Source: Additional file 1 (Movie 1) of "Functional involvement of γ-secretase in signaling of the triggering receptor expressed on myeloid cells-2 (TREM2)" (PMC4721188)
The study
The authors express myc-tagged TREM2-GFP in cultured cells, stimulate it with an antibody against the myc tag, block γ-secretase with the inhibitor DAPT or a dominant-negative presenilin 1, and test calcium signalling, cell shape and bead uptake.

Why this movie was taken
It belongs to the phagocytosis assay. Cells of the mouse microglial line BV-2, transfected with myc-TREM2-GFP, were given latex beads and followed by live light microscopy; in the assay, stimulation lasted 2 h. The image is greyscale transmitted light, with no fluorescence shown. It is a single field; the last frame also has an enlarged inset of a cell at lower left with a black arrowhead, absent from the first frame. The caption does not say whether these cells received anti-myc antibody, isotype control antibody or DAPT. Frame interval and scale are not given, and no clock is visible in the two frames seen.

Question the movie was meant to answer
How do the cells and the beads behave and interact over the recording?

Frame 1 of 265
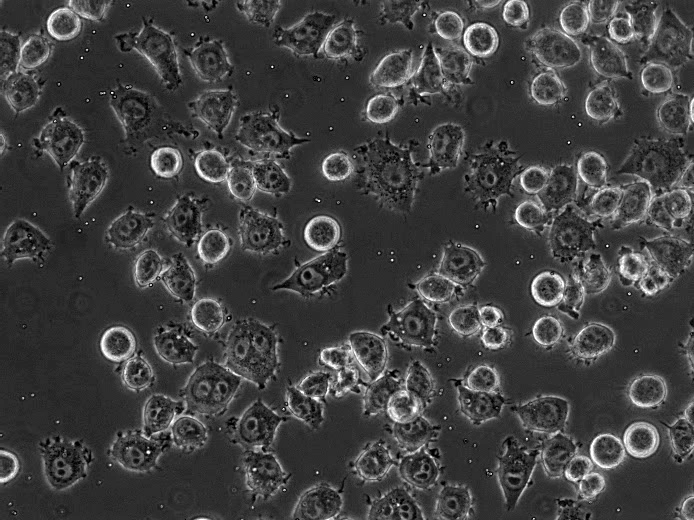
These BV-2 microglia are adherent phagocytes, and at the start they are already extending motile edges among latex beads that mostly lie free between them. In microglia generally, TREM2 has almost no signalling tail of its own and works through its partner DAP12, which recruits the kinase Syk to drive calcium release and actin remodelling. After the TREM2 ectodomain is shed, γ-secretase clears the remaining membrane stub; if that stub accumulates, it can hold DAP12 away from intact receptor. The assay asks whether this changes how cells engulf beads, but this field's treatment is unstated and transfected cells cannot be picked out without fluorescence.

The population is mixed. Many cells are spread thin enough to show nuclei and nucleoli, and their margins carry dark, irregular folds and short projections, probably actin-driven ruffles that could catch beads. Others are round with bright phase halos, so they are thick and weakly spread; they may be loosely attached, or some may be preparing to divide. A few cells appear to have two nuclei.

Small refractile dots, most likely the beads, are scattered over the open substrate, and several touch cell edges. Bright grains also lie over some cell bodies, but one frame cannot separate engulfed beads from surface-bound ones or from vesicles.

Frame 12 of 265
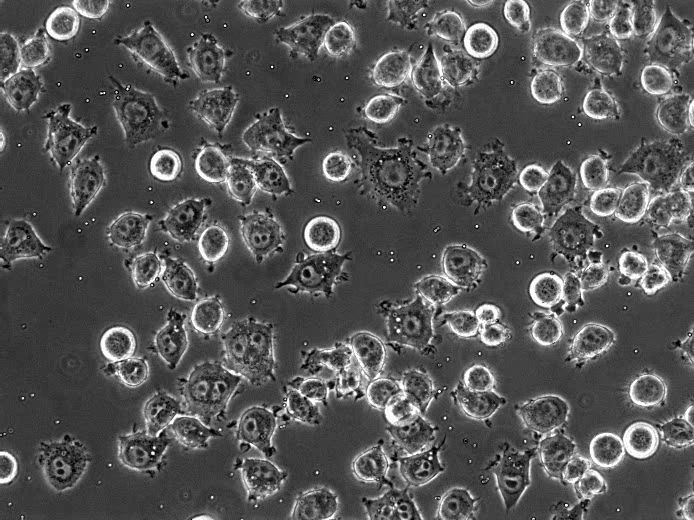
The microglia are remodelling their edges much faster than they are moving: most cell bodies stay near their starting places while the dark marginal folds extend, fold back and reappear elsewhere. This turnover probably reflects Rac-driven actin assembly, with myosin pulling in edges that fail to hold. The tapered cell below the central round cell becomes broader and many-pointed, while a spread cell at upper left withdraws the long, thin sheet on its right side.

Some weakly spread cells are active too. One round cell at upper right pushes out a dark ruffle and becomes teardrop-shaped, whereas the brightest, smoothest spheres barely change.

Many free beads keep their positions, so they have probably settled, and cells must reach them by sweeping their edges over the substrate. The large spread cell near the centre now shows more distinct granules around its nucleus. These could be macropinosomes or other endosomes, or a change in cell thickness; I cannot trace any of them to a captured bead, and no engulfment is clear yet.

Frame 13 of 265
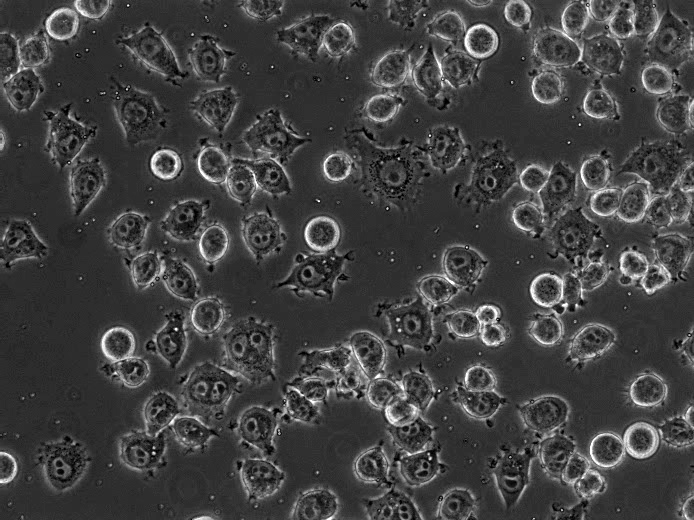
The microglia keep rebuilding their margins within a single frame interval, while their nuclei and cell bodies scarcely move, so protrusion is still local probing rather than migration. The dark, spread cell right of centre gathers the thin sheet at its lower left into a narrow, curled fold. Its neighbour farther right and below now carries a hooked ruffle along its lower edge. Probably each ruffle is a short burst of branched actin assembly that lifts and folds back where the membrane fails to adhere.

The settled beads stay in place even where ruffles work nearby, and I see none being drawn into a cell. Many beads and cell halos dim together across the field, which points to a focus or illumination shift, so I would not read it as bead uptake or cell flattening. The same caution applies to the perinuclear granules noted earlier in the large central cell: they persist but look less bright here.

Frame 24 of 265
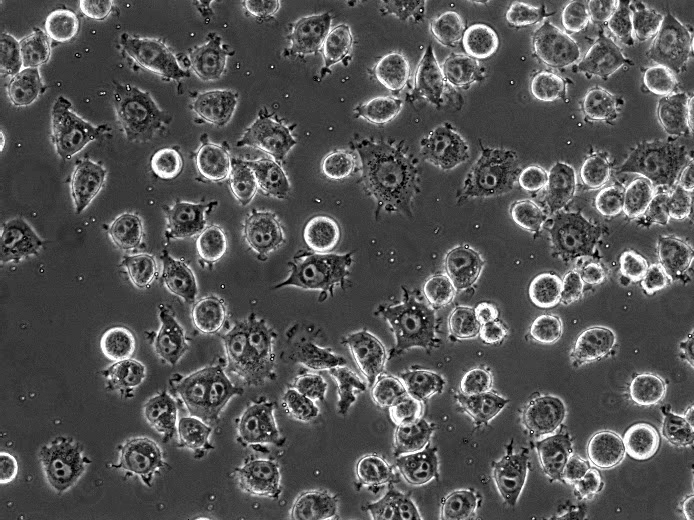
Some microglia now turn scattered ruffling into a more lasting polarity, while most cell bodies still stay near their starting places. The tapered cell below the central round cell replaces its several left-hand points with one long, thin process and keeps it, as its opposite side stays ragged. At upper left, a many-pointed cell becomes a smoother wedge with a point reaching right. Probably protrusion becomes concentrated at fewer sites, while myosin tension straightens the edges between remaining adhesions.

In the crowded lower-middle group, contacts loosen: one cell extends a thin, flat sheet into open space and a neighbour draws out into a narrow shape. The dark spread cell right of centre loses its lower-left fold as ruffles dominate its upper side, then becomes more angular and spiky, consistent with retraction between anchored points.

Many settled beads remain free, but the large spread cell near the centre catches one. A bead just outside its lower margin meets the edge at about frame 14 to 16, dark finger-like folds form beside it, and it stays lodged at their base to the end of the interval. This is attachment, probably helped by local actin assembly, and the bead is still at the margin. Halos and grains brighten again together, supporting an optical cause for the earlier dimming.

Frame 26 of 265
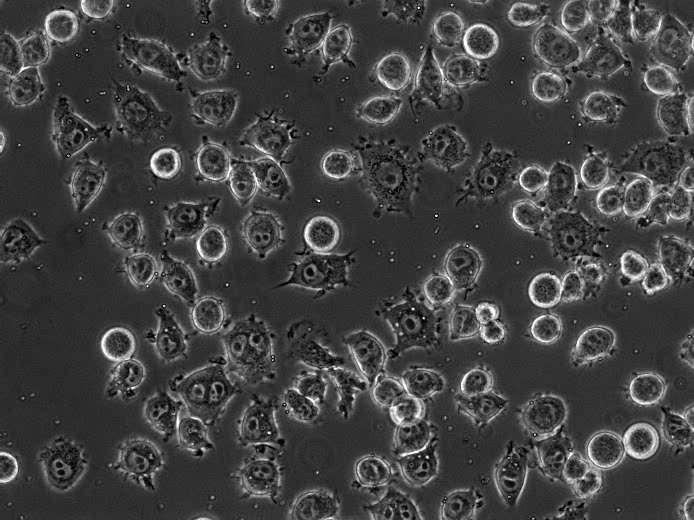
Most microglia continue local probing without net movement, but one weakly spread cell is beginning to flatten. This small cell, tucked below the dark, spread cell at right, loses its compact, bright rim over two frame intervals and gains a thin fringe with dark ruffles along its lower side. Halos dim across the field again, but the new fringe is a change of shape that dimming alone would not produce. Probably the cell is forming new substrate adhesions while actin pushes its edge outward, so some rounded cells are a reversible, less adherent state.

The cell beside the pair of small bright spheres becomes more angular, suggesting tension between anchored corners. The tapered cell keeps its long left process while its lower projection shortens, supporting selective stabilisation of protrusions.

Beads touching cell margins remain there, and none is clearly engulfed.

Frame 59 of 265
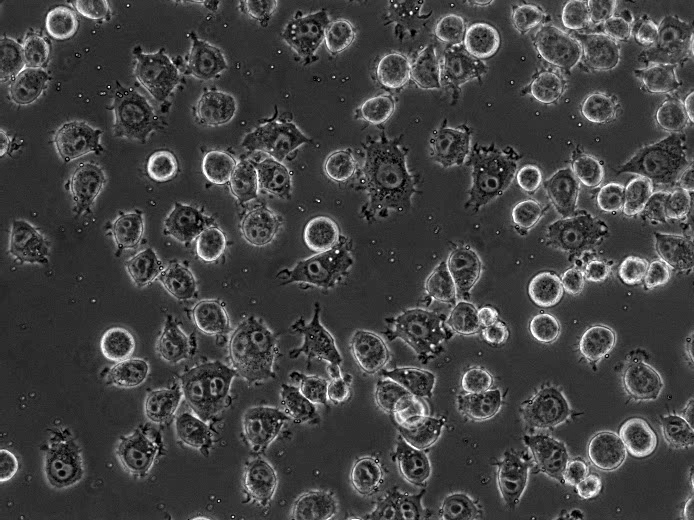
The microglia are switching between spread and rounded states in both directions, so these are probably reversible balances of adhesion, actin protrusion and myosin contraction rather than fixed cell types. The small cell beneath the dark, spread cell at right loses its new fringe and becomes compact and bright-rimmed again, so the flattening noted earlier was only a brief attempt at spreading. Meanwhile, a round cell near the right edge flattens, reveals its nucleus and keeps a ruffled fringe.

Polarity proves short-lived in several cells. The upper-left wedge loses its point, and in the lower-middle group the thin sheet contracts into a narrow, branched cell while its drawn-out neighbour rounds up. The tapered cell is an exception, keeping its left process, now forked at the tip.

The bead lodged at the lower margin of the large central cell passes inside the cell outline by about frame 35, as the folds beside it shorten and the edge spreads beyond it. This could be engulfment, or the cell may simply have spread over the bead. In the dark, spread cell right of centre, a broader bright grain forms near the edge at about frame 30 and persists; it is probably a macropinosome, a fluid-filled vesicle made when a ruffle folds back.

One sphere of the lower-right pair has lengthened over the last three or four frames and begins to narrow at its waist, probably starting to divide.

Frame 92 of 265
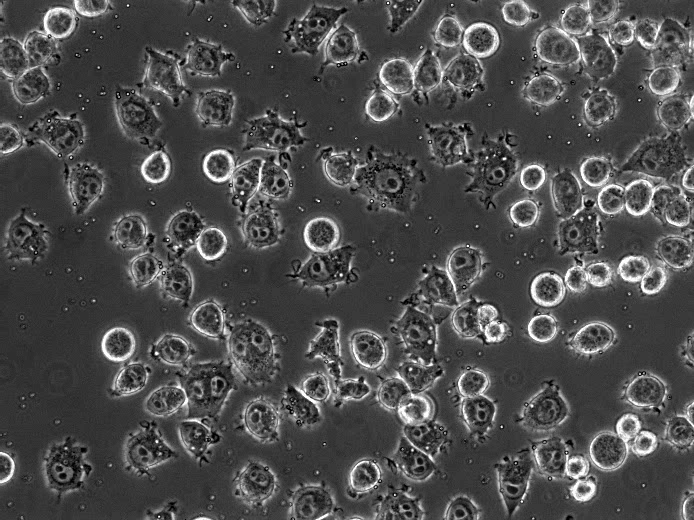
One microglial cell completes division: the elongating sphere at lower right pinches at its middle into two lobes, then separates into two similar-sized, touching daughters. This confirms that some of the bright spheres are mitotic cells rather than poorly attached ones. Cleavage was probably driven by a contracting actin-myosin ring. It is quick compared with recovery, as the daughters remain round and bright to the end of this interval. Other small, bright pairs may therefore be sisters from earlier divisions, while the larger sphere beside the new daughters stays undivided.

The tapered cell holds its left process for much of the interval, then withdraws it and grows curled ruffles at both ends, so even this polarity was temporary.

Right of centre, above the dividing cell, a spread cell loses its ruffles and smooths its outline while two beads stay at its upper margin. Contact there has not led to visible engulfment, so attachment and internalisation appear to be separable steps.

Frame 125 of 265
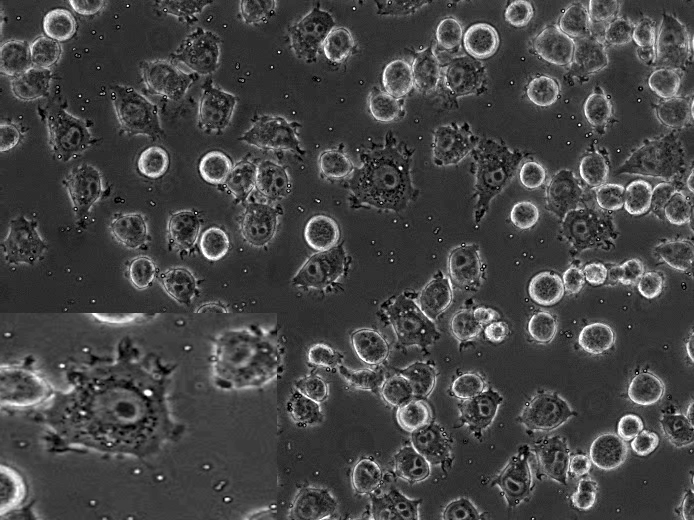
The large spread microglial cell near the centre, now magnified in an inset, keeps a broad, active margin around a crowded interior, where beads could be both caught and stored. Its jagged fringe gathers into a taller ruffle at the upper edge while the lower edge straightens, so actin assembly is probably concentrated on one side and tension sets the other. Most granules around its nucleus are dark, unlike the bright free beads, so many are probably endosomes or lysosomes. The few brighter grains could be beads or phase-bright vesicles, and I cannot tell whether they lie on or inside the cell.

Other cells keep switching adhesion state. The oval cell at right draws in its spiky edge and stays round, perhaps entering mitosis. The smoothed cell with two beads at its upper margin loses most of its remaining spikes and rounds up further, while the beads move slightly apart but stay outside, so long contact has still not led to uptake. The dark, spread cell right of centre elongates into a downward tail, and the tapered cell exchanges its curled ends for one point and a ruffled opposite edge.

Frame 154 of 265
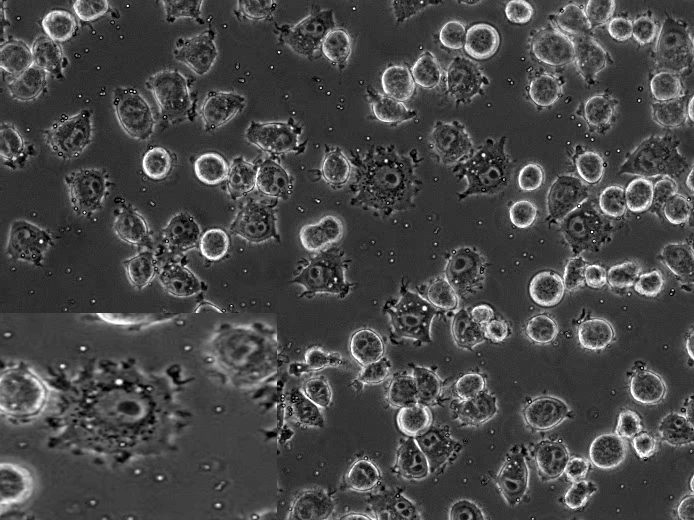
A second microglial cell divides, showing that the bright central round cell was mitotic. It keeps its spherical shape for about half the interval, then lengthens and pinches into two lobes that are still joined, so furrowing is again quick after a long rounded phase. Below it, the earlier lower-right daughters develop rougher, more angular edges, which could be the start of re-adhesion or surface blebbing.

The large cell in the inset moves its ruffling around its perimeter, from the top to the lower left and then to nearly every side, while its nucleus stays put. Actin assembly is therefore changing site without producing lasting polarity. Its bright grains shift around the nucleus while nearby beads stay fixed, which suggests cargo carried by the cell, though not necessarily beads.

At far left, a cell makes new bright vesicles at the base of a ruffle, and two of them merge between about frames 146 and 149 into one broader grain that moves inward. Solid beads would not merge, so these are probably macropinosomes, which in other cells form when actin-rich ruffles collide or close (PMC8355319). Some bright grains inside cells are therefore swallowed fluid, and grain number alone does not measure bead uptake.

The dark, spread cell right of centre withdraws its tail. Four neighbouring cells extend ruffles into a shared gap containing beads, without clear engulfment.

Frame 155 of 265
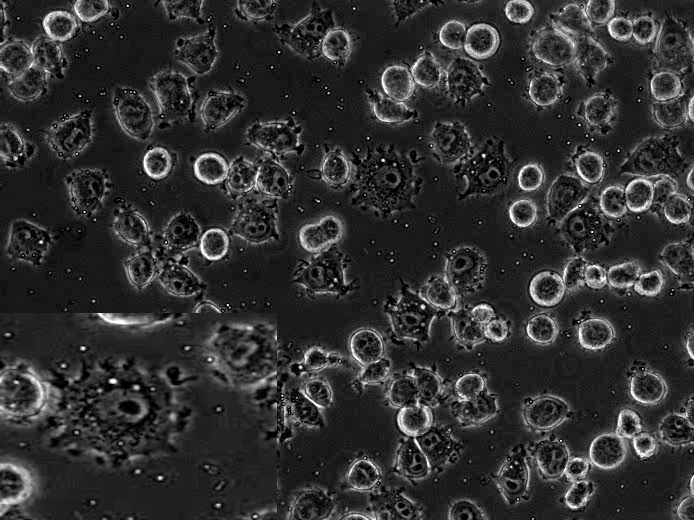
The dividing central cell is still in cytokinesis: its two lobes remain joined, and the boundary between them looks slightly sharper after one frame interval. The furrow is probably still tightening, but the whole field darkens and gains contrast here, so I would not read much from sharpness alone.

In the magnified cell, the brightest grain above the nucleus shifts a short way to the left, while the nucleus and the free beads outside the cell hold their positions. The grain is therefore moving with the cell's interior or surface rather than resting on the substrate. Motor-driven transport of a vesicle along microtubules is one explanation, and a bead carried by moving membrane and cortical actin is another. A neighbouring grain brightens, but so do many others, so this is not evidence of new uptake. The hooked ruffle at this cell's upper right persists while smaller marginal folds rearrange, and no bead is clearly engulfed.

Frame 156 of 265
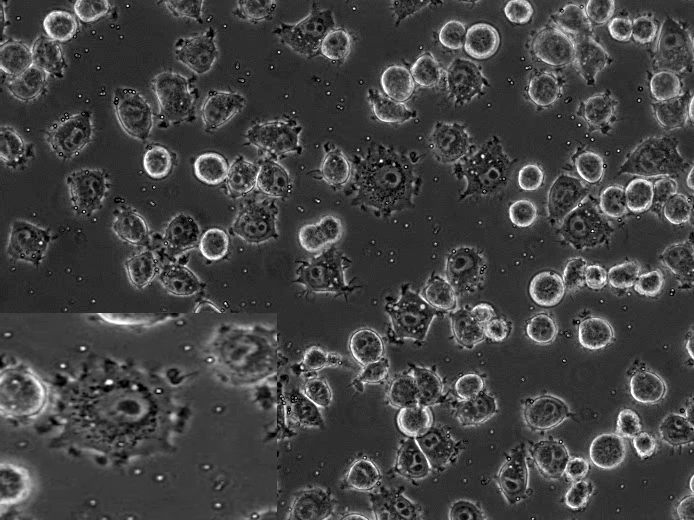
The magnified cell moves its internal cargo in different directions at once: the brightest grain above the nucleus creeps farther left, while a smaller grain at the nucleus's upper right shifts right. The nucleus, the grain between them and the free beads barely move. Such divergent motion favours separate transport over drift of the whole cell. Probably motors carry individual vesicles along microtubules, although surface beads pulled by local cortical flow could look similar, so the grains' identity remains open.

The margin also rearranges locally. The hooked ruffle keeps its head while its tail swings upward, and a fold at the lower left becomes more distinct. The tapered cell's ragged lower edge resolves into thin spikes, consistent with retraction between anchored points, though returning background brightness and a focus change may sharpen them.

The dividing cell's lobes remain joined without clear further narrowing, and I see no definite bead engulfment.

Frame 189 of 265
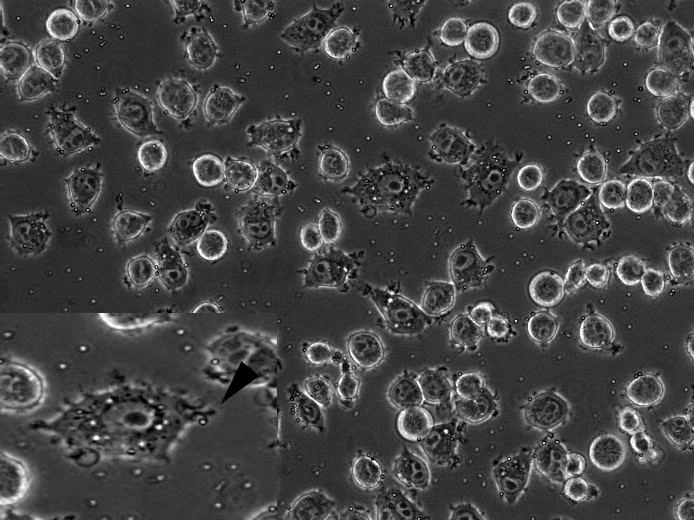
The magnified microglial cell gives a clear case of active bead capture: a ruffled process reaches a previously free bead, and the bead then moves a short way toward the cell. The cell first concentrates its ruffling on the side facing the bead, then extends a process that touches it at about frame 170. Afterward the process partly withdraws, with the bead at its tip. Actin assembly probably drives the reach, while adhesion and actin-myosin pulling draw the bead back. It remains peripheral, so this shows capture rather than completed engulfment. A round fold at the cell's lower left may be a forming macropinocytic cup.

A second cell, below and to the right of the magnified cell's place in the main field, catches a bead and loses it. Its ruffles sweep up a settled bead from about frame 166 and carry it to the cell edge, where it slides along a smooth concave margin; by 182 to 186 it jitters free, and by 188 it rests on the substrate again. The same cell holds large, bright inclusions wider than a bead, two of which merge at about 162, so these are probably macropinosomes.

The central dividing cell separates early into two daughters that remain in contact. The older lower-right daughters become irregular, and one puts out a lobed, granular fringe. In the four-cell group, beads persist between the lower two cells without visible uptake.

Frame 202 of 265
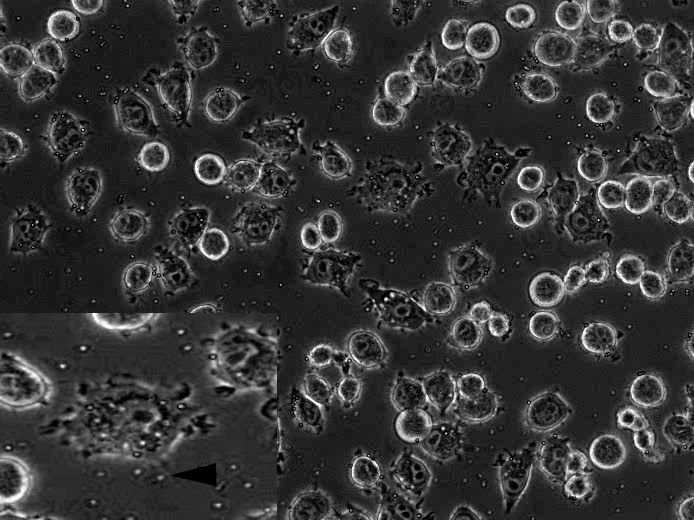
The magnified microglial cell pulls its bead-bearing process back into its body, taking capture a step further. The bead is last seen at the process tip at about frame 191, then the tip curls into a thick, dark ruffle and shortens, after which no separate bead remains where it had been. Folding membrane probably carried the bead inward, consistent with engulfment. A bright grain does form at the base of this ruffle at about frame 196 and moves inward over the next few frames, but it is broader than the bead and may be a macropinosome closed by the same ruffle. The bead could also still be under the ruffle or on the surface.

The cell then loses its left point and becomes compact before ruffling returns around most of its edge, so the earlier elongation was brief. The round lower-left fold disappears quickly, leaving its role as a macropinocytic cup unproven. A second marked bead, free below the cell, has not been reached.

Elsewhere, an upper-left cell narrows into a teardrop with ruffles opposite its tail while its right neighbour rounds up, and a lower cell draws out a tapering tail. Beads lodged between one touching pair remain there.

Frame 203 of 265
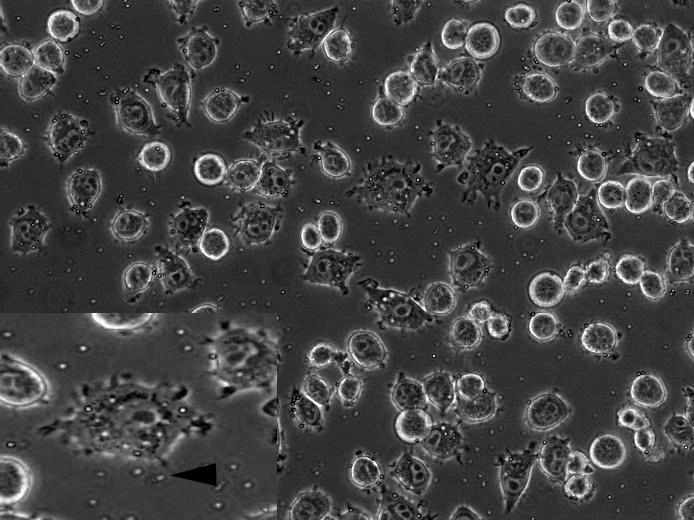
The magnified microglial cell now puts out a small protrusion toward the second marked bead. A short, dark point appears where its taut lower-right edge meets its lower margin and is aimed at the bead, but a gap remains and the bead has not moved. This is probably local actin assembly at a corner anchored by adhesion. One step cannot show whether the cell senses the bead or is only probing, as it does elsewhere; its upper margin also breaks into separate upright ruffles, while the hooked ruffle persists.

Inside, most bright grains hold their places, but one above and left of the nucleus shifts outward and another to its right shifts slightly downward, again favouring separate movement of cargo over whole-cell drift. The bead pulled in earlier still cannot be distinguished among them.

To the right of the magnified cell's position in the main field, the dark, spread neighbour's blunt upper-right ruffle narrows to a thin point. The whole field brightens, so small contrast gains elsewhere are not evidence of uptake.

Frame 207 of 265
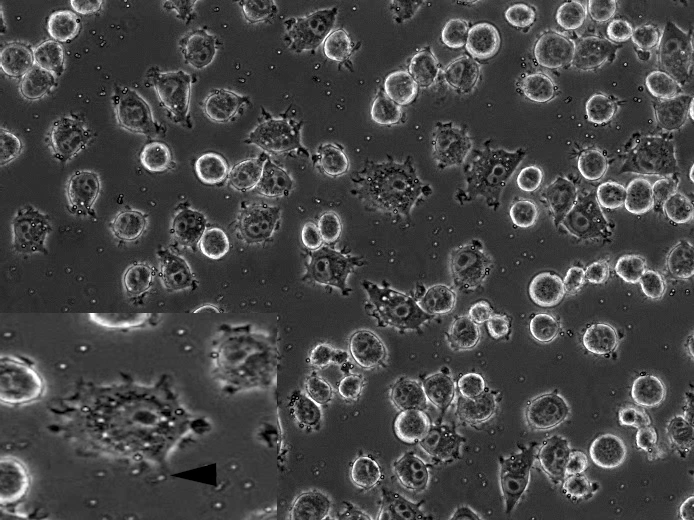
The magnified microglial cell extends its lower-right protrusion until its tip meets, or nearly meets, the second marked bead. The dark point seen at that corner becomes a thin, pale process while the bead stays put, so the cell is reaching for the bead rather than pulling it in. Continued actin assembly at the anchored corner could drive this, but contact is not yet capture.

A bright grain also appears at the base of the cell's right-hand ruffle and shifts inward toward the nucleus over the next two frames, as the ruffle condenses into a dark, rounded knob. The grain is broader than a free bead and no free bead was seen arriving there, so it is more likely a macropinosome, sealed off when the ruffle folded back, than a bead. The hooked ruffle at the upper margin meanwhile opens into separate upright folds.

Elsewhere, the tapered cell regains ruffles along its lower-left edge, and beads between the touching pair remain uningested.

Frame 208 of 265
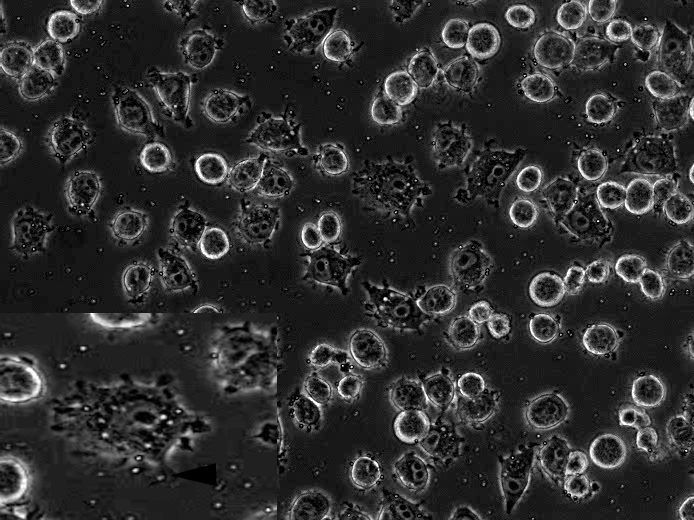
The magnified microglial cell keeps remodelling its right-hand edge without yet taking the second marked bead. The rounded dark knob on that side becomes irregular, and a second dark fold stands out just below it along the concave margin. Actin-supported membrane is therefore probably still folding here, and the knob was not a settled structure. This weakens its link to a macropinosome, although one could already have pinched off.

The marked bead holds its position and shows no pull toward the cell. The thin process reaching for it is harder to follow because the background darkens across the field, so I would not call this either retraction or firm contact.

Most bright grains, including the group to the right of the nucleus, stay almost still, in keeping with intermittent cargo movement. Elsewhere the cells hold their shapes, and beads beside the touching pair remain outside.

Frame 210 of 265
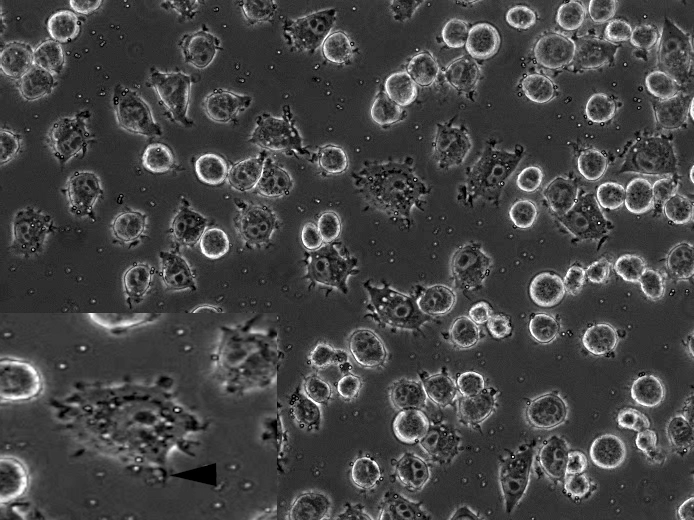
The magnified microglial cell now makes firmer contact with the second marked bead, building dark membrane folds where its lower-right process meets it. The process, hard to follow last time, is again visible and ends in a thicker, darker tip against a pale, rounded body that is probably the bead. The field brightens here, but free beads farther away gain no such dark border, so the folds are probably real. Local actin assembly may be starting to push membrane around the bead, as in an early phagocytic cup, though a ruffle lying over or beside it would look similar. The bead has not clearly moved toward the cell, so this is contact and perhaps partial wrapping, not engulfment.

A second free bead nearby, just below a grain at the cell's lower margin, also gains dark folds on both sides, so the cell is reaching more than one bead at once. Both this bead and the marginal grain stay almost still. Along the concave margin above, the second dark fold first splays into points, then thins to a spike, so this membrane is still being remodelled within single frame intervals. The beads beside the touching pair remain outside.

